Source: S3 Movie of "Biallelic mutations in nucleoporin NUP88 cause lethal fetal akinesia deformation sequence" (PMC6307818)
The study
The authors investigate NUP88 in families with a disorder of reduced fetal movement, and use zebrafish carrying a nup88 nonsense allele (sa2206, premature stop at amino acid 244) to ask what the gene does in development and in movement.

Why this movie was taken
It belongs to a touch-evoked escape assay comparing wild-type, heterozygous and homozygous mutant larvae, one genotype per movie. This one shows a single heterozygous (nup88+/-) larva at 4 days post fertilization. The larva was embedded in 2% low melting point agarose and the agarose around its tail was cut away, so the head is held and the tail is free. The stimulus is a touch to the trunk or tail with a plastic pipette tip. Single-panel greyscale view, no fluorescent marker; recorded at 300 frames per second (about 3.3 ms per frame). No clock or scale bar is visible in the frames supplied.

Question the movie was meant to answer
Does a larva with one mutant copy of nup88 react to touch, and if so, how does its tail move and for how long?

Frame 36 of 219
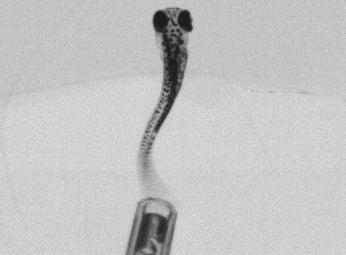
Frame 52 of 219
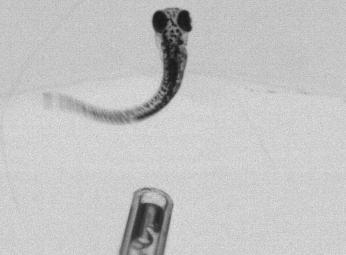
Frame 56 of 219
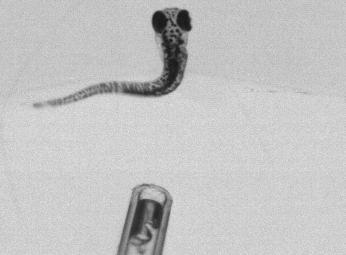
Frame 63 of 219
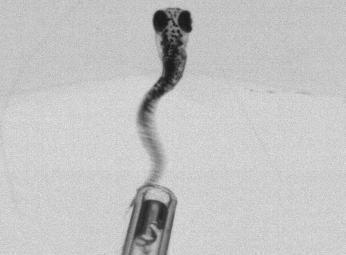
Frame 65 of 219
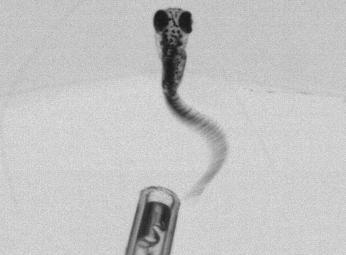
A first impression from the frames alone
The slow rhythm starts as a step, and its first cycle is no longer than the next, so the pipette probably does not set its pace. Seen: fast postures recur about 8 frames apart (near 41 and 49, per the notes). Comparable touched-side extremes then fall at frames 52, 71 and 90, 19 frames apart each time. Frames 57 and 75 (18 apart) and 69 and 88 (19 apart) are near matches in posture. The 52-71 cycle includes tip-pipette overlap around 60-65. The 71-90 cycle has at most a brief edge crossing, yet lasts as long. Inference: the period roughly doubles in one step and then holds, rather than drifting down as in a fading bout. This weakens the notes' idea that pipette contact caused the delay and favours a switch between two spinal states. Other work describes slow struggling in restrained larvae.

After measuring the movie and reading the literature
Held fish larva switches from escaping to struggling
In three of three touched, head-held fish larvae (one per genotype), the tail makes a few quick beats with bends running mostly head to tail, then changes to slower, larger bends running tail to head, which looks like known struggling rather than a tiring escape.

Two tests that the full claim needs could not be run: no nerve or muscle was recorded, and no larva in the set was unrestrained or stimulated without contact. What follows concerns movement only, in three larvae, one per genotype.

When touched, the heterozygous larva bends away from the pipette, makes about two fast beats, then changes to large slow bends. The first reader saw the change of period largely correctly. Left extremes fall 10, 19 and 20 frames apart and right extremes 13, 17 and 18. The left side looks like a doubling; the right side is a smaller step. The fast rhythm is brief, one beat ends over the pipette, and 'holds' rests on two cycles.

The stronger evidence is the direction of the bending wave. In the fast phase, 3 of 4 bends in this larva travel head to tail, as in swimming. From about frame 55, 4 of 4 travel tail to head, while bend angle roughly doubles (kymograph). Slow, large, reversed waves are what held tadpoles show when struggling (PMC12723385).

The other two touch movies agree. Over all three, 10 of 12 fast-phase fronts are forward, and 14 of 14 slow-phase fronts are reversed by sign, 11 of them clearly. The exceptions are one reversed early front here and one flat one in the null. Three wild-type fronts are too shallow to count, and the null has only one reversed front. In the wild type 4 of 6 clear reversed fronts follow after the pipette has left view, so the pipette does not set the slow pace there. It may still trigger the change. The wild type also corrects the claim: its slow cycles lengthen from 20 to 33 frames, so the slow mode drifts.

I read this as a change from escape to struggling, about 80% likely. 'A switch between two spinal states' goes further than the movies do.

The source paper does not describe it. It reports whether larvae respond and for how long; Fig 5G superimposes frames in 200 ms bins, hiding order and direction. Two regimes in an evoked zebrafish response are known (PMC5499942), and struggling under restraint is known. This is another case of a familiar behaviour. Its use is for the assay: 'escape duration' here probably pools two motor patterns. Whether the gene affects one of them cannot be told from three examples, but the recordings behind Fig 5H could be scored for it.

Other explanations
1. Pipette contact sets the slow pace (about 7%). For: the S3 tip overlaps or snags on it at 46-48 and 60-64. Against: the next S3 cycle has only brief edge crossings and is as long; 4 of 6 clear reversed fronts in S2 (105.6-169.8) come after the pipette has left view; in S4 it is away from the tail in the slow-phase frames viewed. Contact as the trigger is not excluded: all three larvae were touched and S2 and S3 touched again after the first beat.

2. A fading bout that slows gradually (about 8%). For: S2 left intervals run 8, 20, 25, 31, 33 and right 13, 22, 28, 32, 27; S3 right 13, 17, 18. Against: bends grow and wave direction reverses, which fading does not predict. Slowing happens within the slow mode, after a jump at its start.

3. Passive recoil or tether mechanics reverse the curvature wave (about 4%). For: only kinematics, head fixed. Against: forward waves occur under the same tether, and the wild type sustains reversed waves for about 100 frames.

4. Genotype effect (under 1%): the wild type shows it most.

5. Tracking or frame artefact (under 1%): postures are visible by eye.

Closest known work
Nearest opened: PMC12723385. Xenopus tadpoles gripped by the head struggle with slow, large bends and caudorostral propagation that changes direction near the tail. Same: those features. Differs: frog; the order is coil, struggle, then coil and swim on release, whereas here fast forward waves come first. It cites Liao and Fetcho 2008 for struggling in zebrafish larvae; I did not find or read that paper.

PMC5499942 (opened): 4 dpf zebrafish escapes have a fast (>30 Hz) and a slow (<=30 Hz) part; the text mentions struggling for continuous stimulation. Differs: acoustic stimulus; the slow cycles here are 9-18 Hz; passages read do not report reversed waves.

PMC6701946 (opened): head-embedded free-tail zebrafish; no struggling passage returned. PMC10169611 (opened): no match. PMC4183566 (abstract only): normal zebrafish swim bursts progress rostrocaudally.

Left as new: only the order, quick forward beats turning within one touch response into reversed slow bends in zebrafish, in 3 larvae. Much of this may be in papers I could not reach.

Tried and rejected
Two earlier midline tracks failed (wrong seed in S3; pipette mask swallowing the tail). Curvature beyond about 0.6 of tail length is blurred and was left out of the front fits. Window lags agree in sign up to 0.55 in S2 and 0.65 in S3, but hit the search limit further back. Pipette template matching lost the S2 pipette after about frame 94, in line with it leaving view. No formal step-versus-ramp fit: too few cycles. No retrieved zebrafish paper describes a touch-evoked change from fast swimming to struggling in a head-held larva.

